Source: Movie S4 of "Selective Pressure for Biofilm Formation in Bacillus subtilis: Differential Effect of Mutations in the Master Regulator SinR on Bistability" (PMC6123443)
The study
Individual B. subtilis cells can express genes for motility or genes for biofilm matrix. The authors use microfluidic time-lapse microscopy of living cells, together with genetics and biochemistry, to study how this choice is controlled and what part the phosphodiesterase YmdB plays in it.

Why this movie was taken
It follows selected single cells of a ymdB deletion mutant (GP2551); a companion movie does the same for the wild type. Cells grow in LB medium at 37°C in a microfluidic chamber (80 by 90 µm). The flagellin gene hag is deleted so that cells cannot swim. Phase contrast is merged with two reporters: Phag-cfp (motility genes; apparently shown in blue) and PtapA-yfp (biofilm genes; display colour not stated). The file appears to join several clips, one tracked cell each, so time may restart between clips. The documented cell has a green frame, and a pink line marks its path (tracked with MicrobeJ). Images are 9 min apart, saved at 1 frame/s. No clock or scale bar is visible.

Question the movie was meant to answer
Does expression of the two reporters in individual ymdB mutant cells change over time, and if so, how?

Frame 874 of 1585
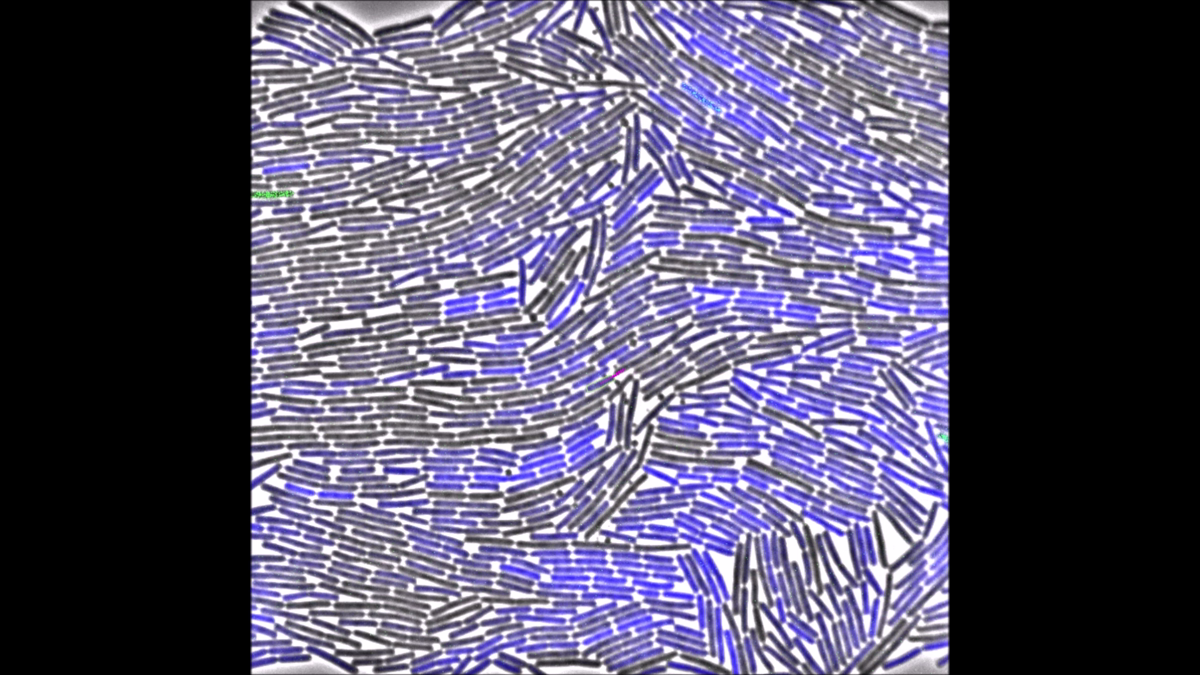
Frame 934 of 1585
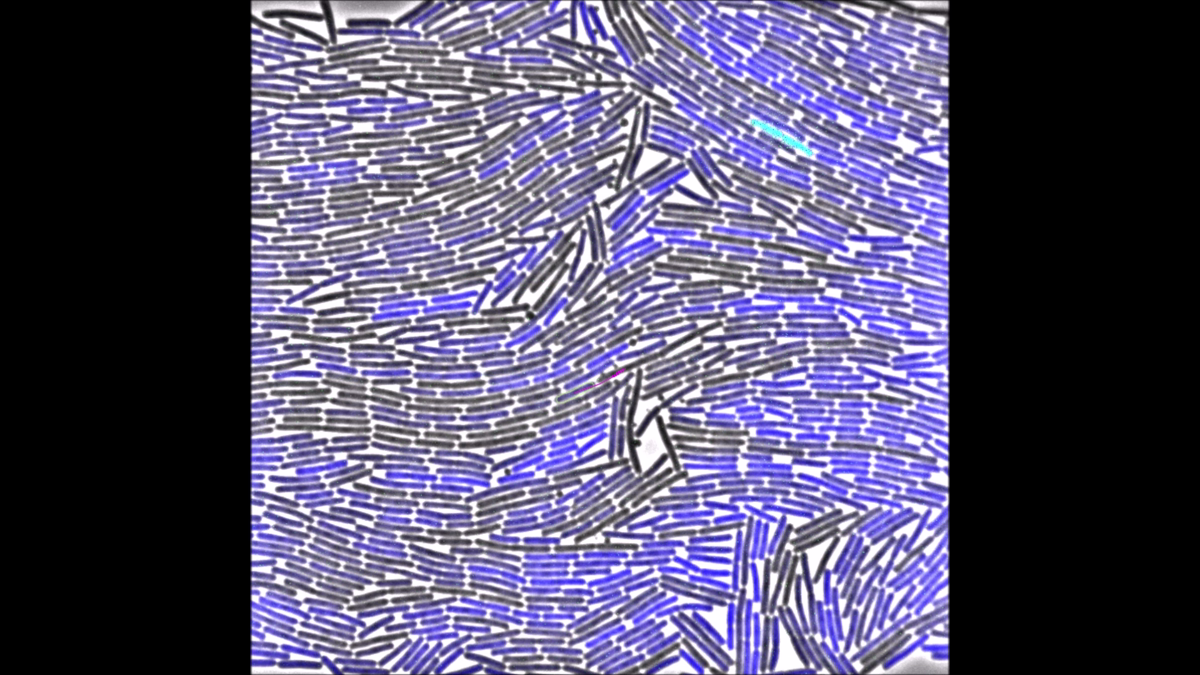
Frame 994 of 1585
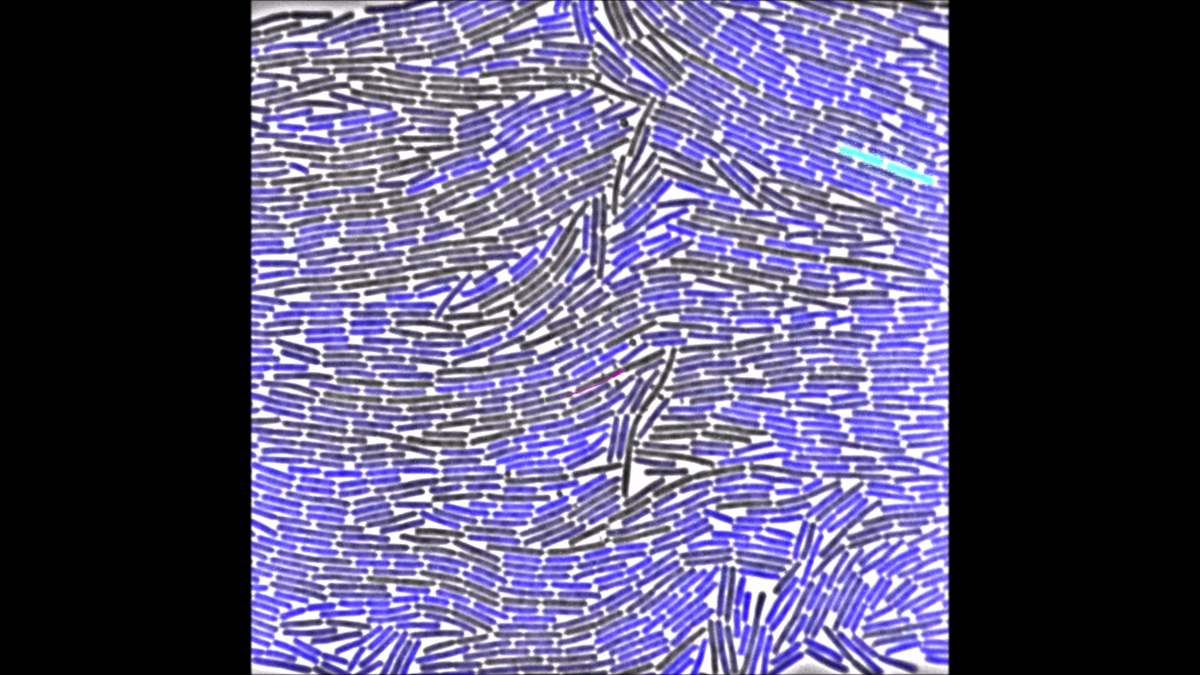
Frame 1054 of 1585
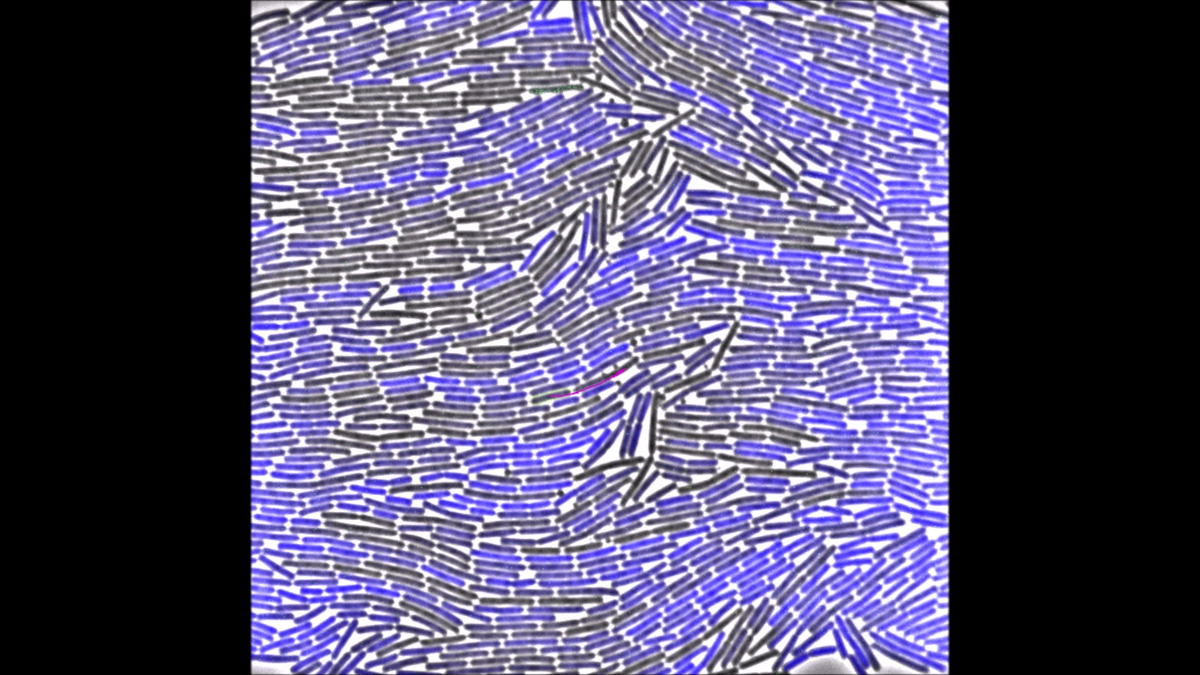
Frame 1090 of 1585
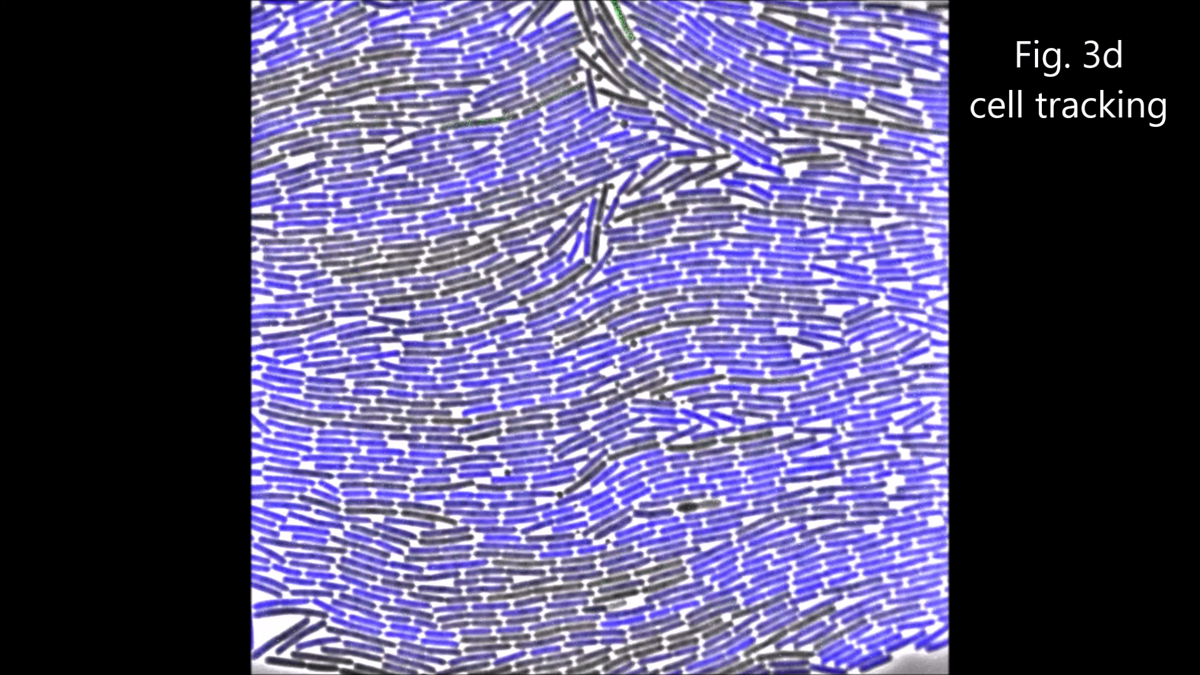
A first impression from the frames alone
One lineage expresses motility and matrix reporters together through growth and a division. Seen: PtapA-yfp rises steeply in a rod within a Phag-cfp-positive clone. The signal then spans two similarly bright rods, and both reporters stay bright until the cells leave view. The notes estimate about 70% lengthening over 27 min with no visible loss of Phag-cfp, so CFP left over from before is an incomplete explanation. Known: SlrR-SinR normally frees matrix genes and represses hag, which makes the two states largely exclusive. Inference: without YmdB, SlrR may reach a level that titrates SinR off tapA but is too low to silence hag, or the hag promoter may escape SlrR-SinR control. This would make YmdB important for the exclusivity of the switch as well as for how often cells enter matrix. Only one lineage shows it clearly, and display saturation could hide modest dilution.

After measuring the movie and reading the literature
Mutant cell expresses motility and matrix genes together
One bacterial lineage lacking YmdB turned on a biofilm gene while its motility reporter stayed bright through growth and division, which the authors already show in their Figure 3E and which normal cells also do.

What could not be tested comes first. Raw channels, single-colour controls and the genotype of this cell are not available, so the cause is untested. The test the mechanism needed, a wild-type comparison, came out against it.

The observation holds for one lineage. In the ymdB mutant a rod inside a motility-reporter-positive clone turns on the matrix reporter, elongates, divides and leaves view with both colours bright. Its CFP display value stays at 141-152 against 72-102 around it, while its length grows x2.13 in 36 min by a threshold that brightening cannot inflate. Leakage from YFP is not the main cause, since another YFP cell has almost no CFP.

The movie overstates how flat CFP is: 24-62% of axis pixels are clipped in blue, and in the last frames the cell no longer ranks in the top tenth of the field. Fig 3E, from separately recorded channels, shows CFP steady for about 27 min and then about 82% at 45 min (by eye). That is less than growth alone would remove, so I infer that CFP was still being added for part of the time. Slow maturation may contribute.

The proposed role for YmdB in keeping the two programmes exclusive is not supported. Wild-type cells do the same. In Movie S1, where CFP is not clipped, seven growing lineages picked for high CFP at matrix onset kept a median 95% of their CFP while lengthening x1.89 in 32 min; 7 of 7 stayed above the CFP median and 4 of 7 above the 75th percentile. These were chosen for high CFP, followed automatically and measured with a fixed threshold, so they show that it happens, not how often. The authors' own counts are 0.3% for wild type and 0.2% for the mutant. In the mutant, this is one of about five YFP lineages, too few for a rate. Two measurements go the other way: bright wild-type YFP pixels become CFP-poor later, and few late wild-type YFP segments reach the top tenth of CFP. Growth arrest and display scaling confound both. A new sinR mutation in this cell is not excluded.

The finding is already published. The last clip of this movie is captioned 'Fig. 3e cell tracking' and follows this cell; the legend and text state that both programmes are expressed simultaneously, and a commentary repeats it. Only a growth-corrected reading is added here, and it points to ordinary wild-type behaviour.

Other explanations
1. Leftover or still-maturing CFP with hag already off: about 15%. For: parent clone CFP-positive, display clipped, Fig 3E falls at the end. Against: x2.13 growth over 36 min against a plotted fall of about 18%.

2. A new sinR suppressor: about 7%. For: the ymdB sinR double mutant expresses both programmes, and the authors call other YFP cells in this field suppressors. Against: they do not call this cell one; it leaves view, so it is not excluded.

3. YmdB loss relaxes exclusivity (first reader's idea): about 5%. For: the mutant lineage's CFP is near the top of its field. In S1 bright-YFP pixels become CFP-poor, with 97% above the YFP-negative median at frame 21, 33% at 30 and 10% at 42. After frame 34 only 0-4% of wild-type YFP segments exceed the 90th CFP percentile. Against: published counts are 0.3% wild type and 0.2% mutant; wild-type lineages keep CFP through growth; in the growing wild-type field of S3, 19-44 of 78-182 YFP segments per frame exceed the 75th percentile. One of about five mutant lineages gives no rate.

4. YFP-to-CFP bleed-through as the main cause: under 3%.

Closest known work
PMC6123443 (source, opened): same cell and same claim, with a wild-type counterpart. Left as new: only the growth-corrected reading, which is a refinement.
PMC6282208 (commentary, opened at passages): repeats that a few cells express both programmes and that sinR-deletion suppressors express both.
PMC10469600 (opened at passages): pairwise reporters, including hag and tapA, in colony biofilms; no passage on hag with tapA was found by my search words, so it is a lead only.

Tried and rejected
Recovering true CFP from cell-edge pixels failed: about half are clipped and neighbours contaminate them. A fixed-phase whole-cell segmentation missed this lineage in S2, so its zero counts are not used; YFP-based segments do recover the lineage, although they rank it below the 90th percentile in frames 39-41 because the field brightened and the display is clipped. A by-eye wild-type zoom gave no usable trace and was replaced by automatic following. From the first version of this report I withdrew the 85% probability, which did not add up with the rivals.

